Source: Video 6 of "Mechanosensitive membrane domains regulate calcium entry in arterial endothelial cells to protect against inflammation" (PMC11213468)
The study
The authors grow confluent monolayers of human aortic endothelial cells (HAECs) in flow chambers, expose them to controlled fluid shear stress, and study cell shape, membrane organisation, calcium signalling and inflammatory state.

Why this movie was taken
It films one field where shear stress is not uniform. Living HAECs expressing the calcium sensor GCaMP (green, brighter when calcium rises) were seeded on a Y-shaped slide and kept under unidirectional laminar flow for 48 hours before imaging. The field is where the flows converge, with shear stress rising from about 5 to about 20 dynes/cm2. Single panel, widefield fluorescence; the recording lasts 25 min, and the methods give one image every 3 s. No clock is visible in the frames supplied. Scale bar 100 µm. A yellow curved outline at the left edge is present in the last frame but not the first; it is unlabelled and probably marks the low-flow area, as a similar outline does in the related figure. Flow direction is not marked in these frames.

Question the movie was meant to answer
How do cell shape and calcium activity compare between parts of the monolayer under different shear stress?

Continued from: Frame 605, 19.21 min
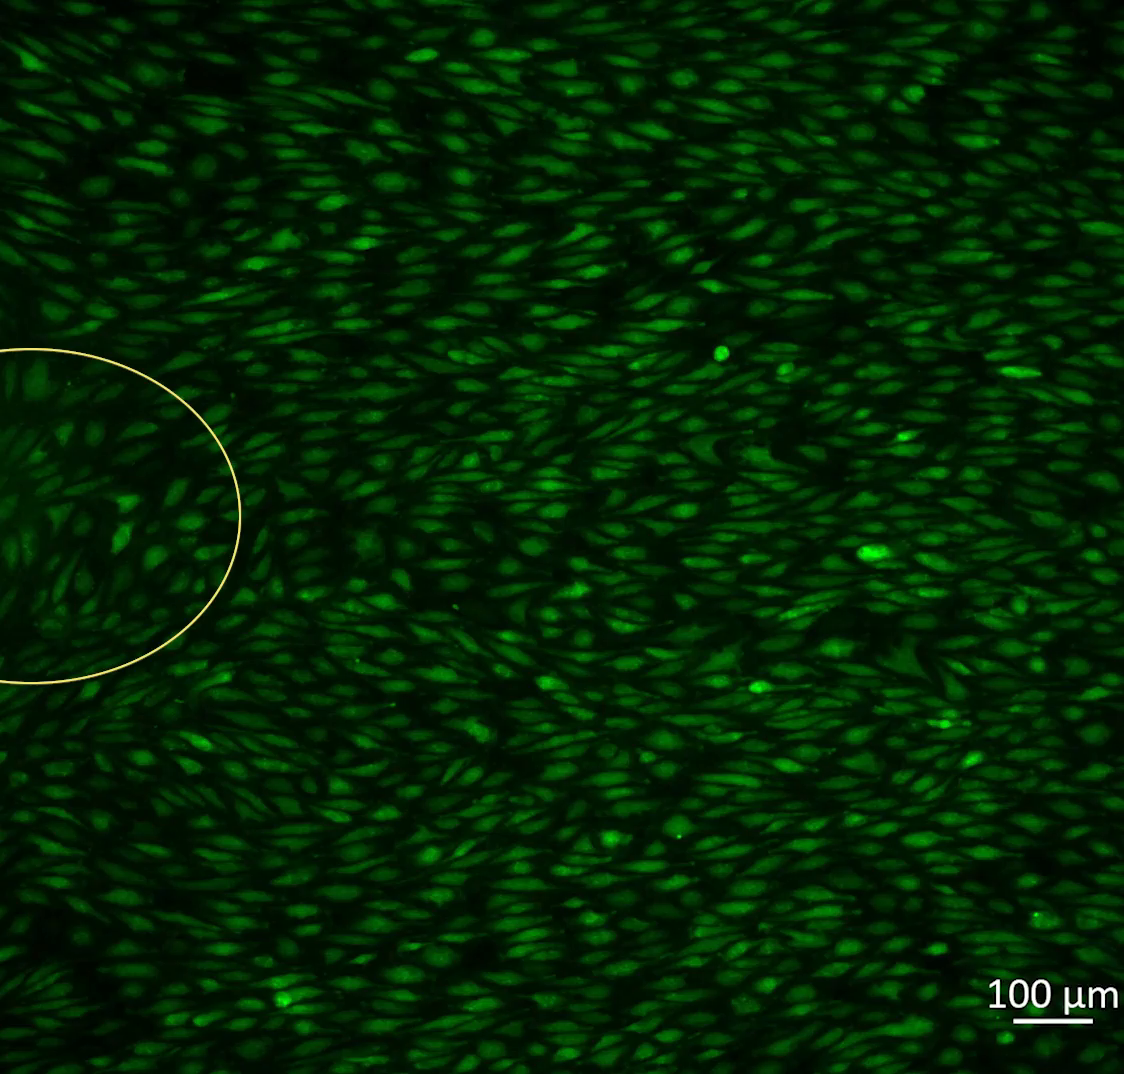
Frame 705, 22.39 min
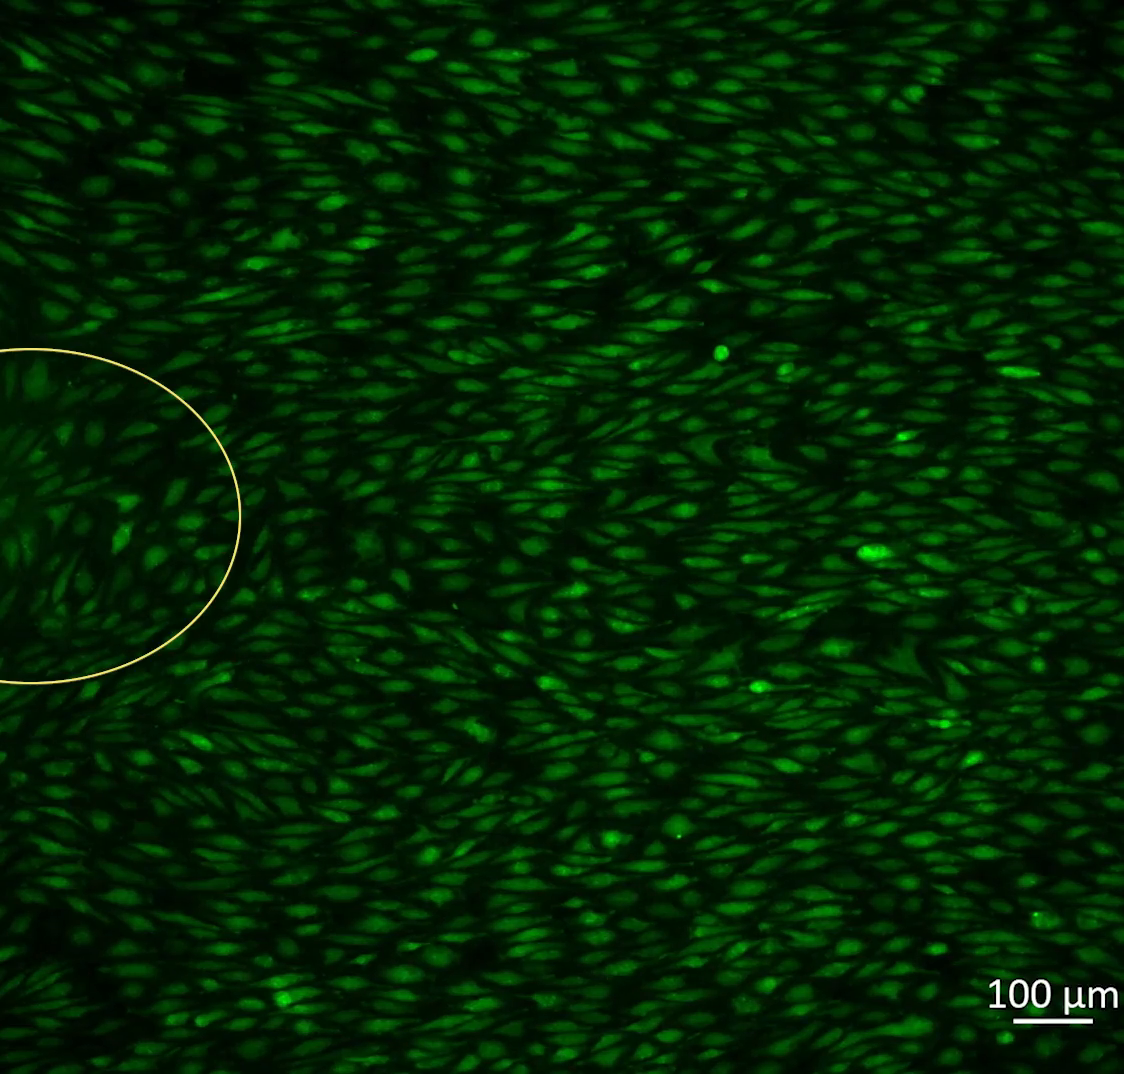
High-flow cells again signal at the same ends, which strengthens the case for local calcium entry, while whole cells in both zones stay near rest. About 20 flashes appear in this interval and none is in the low-flow pocket. The thin streak lying roughly along the flow lights a process that flared along most of its length many minutes before, so a passing particle is unlikely. The spot just below the brightest cell stays lit in two consecutive images and also returns to a place that flashed earlier. My test for local calcium signalling, recurrence at one cell end, is therefore met at these sites, though single spots elsewhere could still be debris. One flash among the upper aligned cells fills the downstream end of a spindle and leaves its body dim.

Other specks stay fixed, including one at the edge of a round cell in the lower part of the sheet; these are probably attached debris or bright cell fragments, and they behave quite differently from the flashes.

The brightest cell is a plump oval, about 40 by 19 µm, so thickness may contribute to its lasting signal. The rounded cell stays compact and has not visibly divided.

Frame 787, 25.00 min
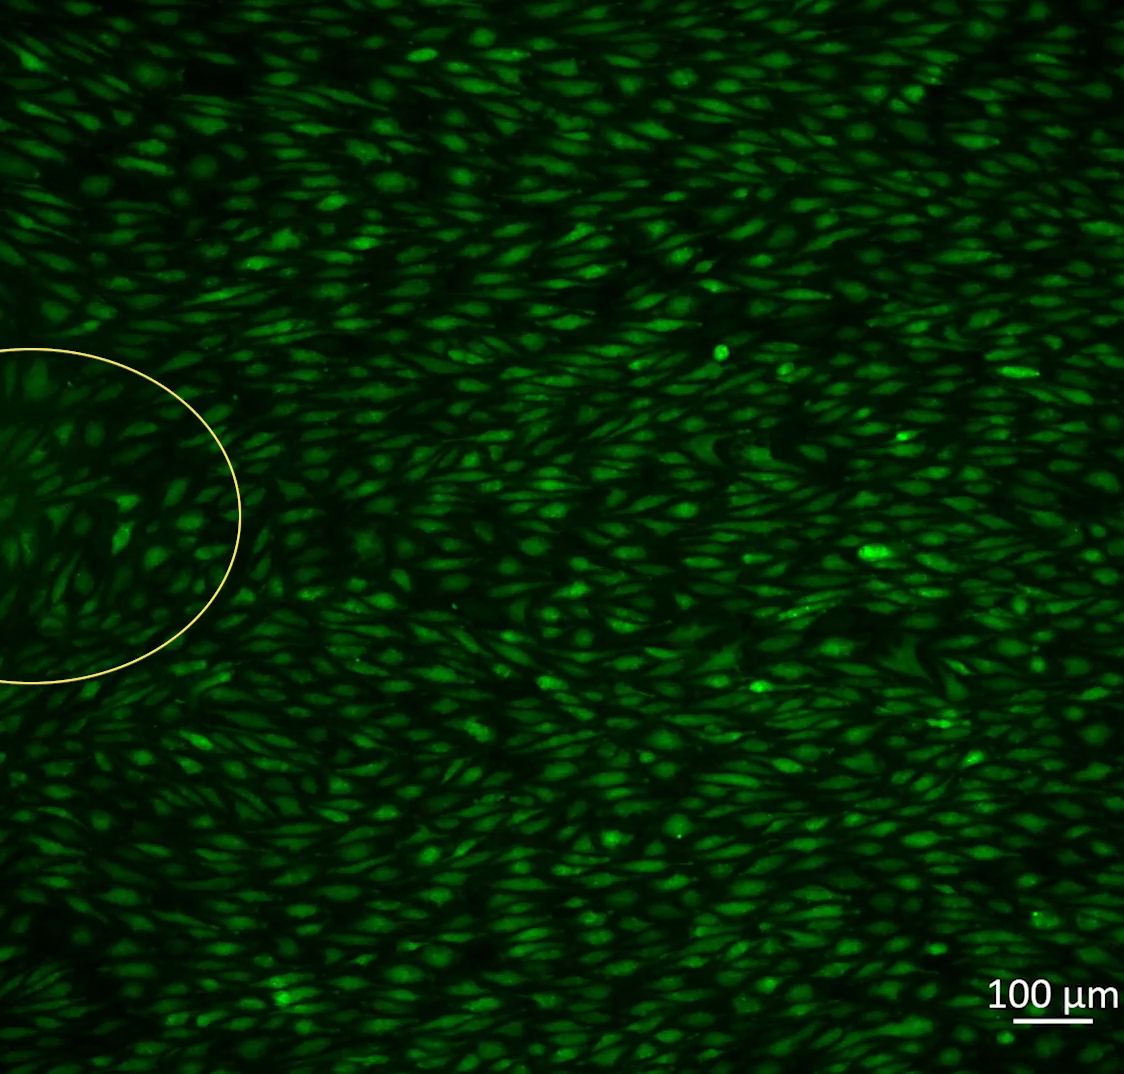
The endothelial cells end the recording with stable shapes and near-resting whole-cell calcium in both zones, while high-flow cells still flash at their ends about once per recorded image. The process just below the brightest cell lights once more, this time as a streak along its length that is gone in the next image; one larger flash covers a good part of a cell near the lower arrows. None appears in the low-flow pocket and none spreads to a neighbour.

Steady fine structure looks different. A slim cell below the brightest one keeps the same row of bright dots, and the brightest cell keeps its patchy interior, which fits clumped sensor or autofluorescent granules.

The two zones therefore differ in shape and in calcium activity. Short, variably tilted pocket cells grade into aligned spindles, and of some 230 flashes, about 210 of them after the first minute of live recording, at most one lies in the pocket, against about twelve expected from its cell number. Cells just beyond its tip are intermediate. Brief calcium entry at downstream ends thus goes with higher shear and alignment, though the movie cannot say which of the two it depends on. The flashes also became about five times rarer during the recording, for a reason it does not show.

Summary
Endothelial cells sense flow as shear on their surface. In other work, calcium signals and slower actin and junction remodelling turn steady shear into alignment. After 48 h of flow, this aortic sheet already carries that record at 0.00 min: short, variably tilted cells occupy a pocket at the fork of the Y, and cells grade into spindles downstream, where the streams merge. Labels and arrows shown before about 6.3 min lie over a held copy of the first image, so that interval says nothing about signalling.

The live recording runs from about 6.3 min on the movie's clock to its end, in about 100 distinct images, some 15 s apart if they span 25 min. Whole cells in both zones stay near resting GCaMP, and no wave spreads. High-flow cells, however, flash locally at their ends. About 230 such flashes appear, most lasting one image; they sit on thin processes whose cell body tends to lie upstream, and many sites light again minutes later. At most one falls in the low-flow pocket. The flashes become about five times rarer over the recording, while the sheet's fluorescence dims only about 7%.

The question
The movie answers this for both shape and calcium. Low-flow cells are less elongated (length to width about 2.1, against 2.5 downstream) and lie about 35° from the drawn flow, against about 9°, with a gradual transition. The frame at 0.00 min shows this unobstructed and 3.12 min adds the flow direction.

Calcium differs in local activity, not in resting level. Flashes number about 2 per 100 cells in the pocket, 10 just beyond its tip and nearly 40 farther downstream (falling to about 20 at the far edge of the field). Frames around 9.2, 11.1 and 23.9 min show clear examples. The study's separate recordings agree: flashes recur at downstream ends at 20 dynes/cm² and are fewer, mostly at one site, at 5. Shear and alignment change together here, so the movie cannot say which sets the activity; 15 s sampling may also miss the shortest events.

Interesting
1. Calcium rises are confined to downstream ends, with cell bodies dim. About 48 sites recurred, against about 11 expected by chance, so local calcium is much likelier than debris, though some single spots may be debris. In other work, shear-released ATP at caveolae-rich regions opens P2X4 (PMC6297820). A membrane-targeted sensor with a calcium-insensitive co-marker, plus P2X4, Piezo1 or TRPV4 block, would identify the source.

2. The flash rate falls from about six to about one per image (6.8 to 25.00 min). The study's high-flow recording shows no such fall, so it is not a general effect of imaging. Settling after a disturbance at the start is a guess; repeating with a longer dark, steady-flow period first would test it.

3. Small groups of high-flow neighbours share a tilt away from the drawn flow (3.12 and 5.98 min), more than random placement predicts. Junctional tension may set orientation locally alongside shear. Mapping local flow with beads and reducing VE-cadherin or contractility would separate fluid from neighbour effects.

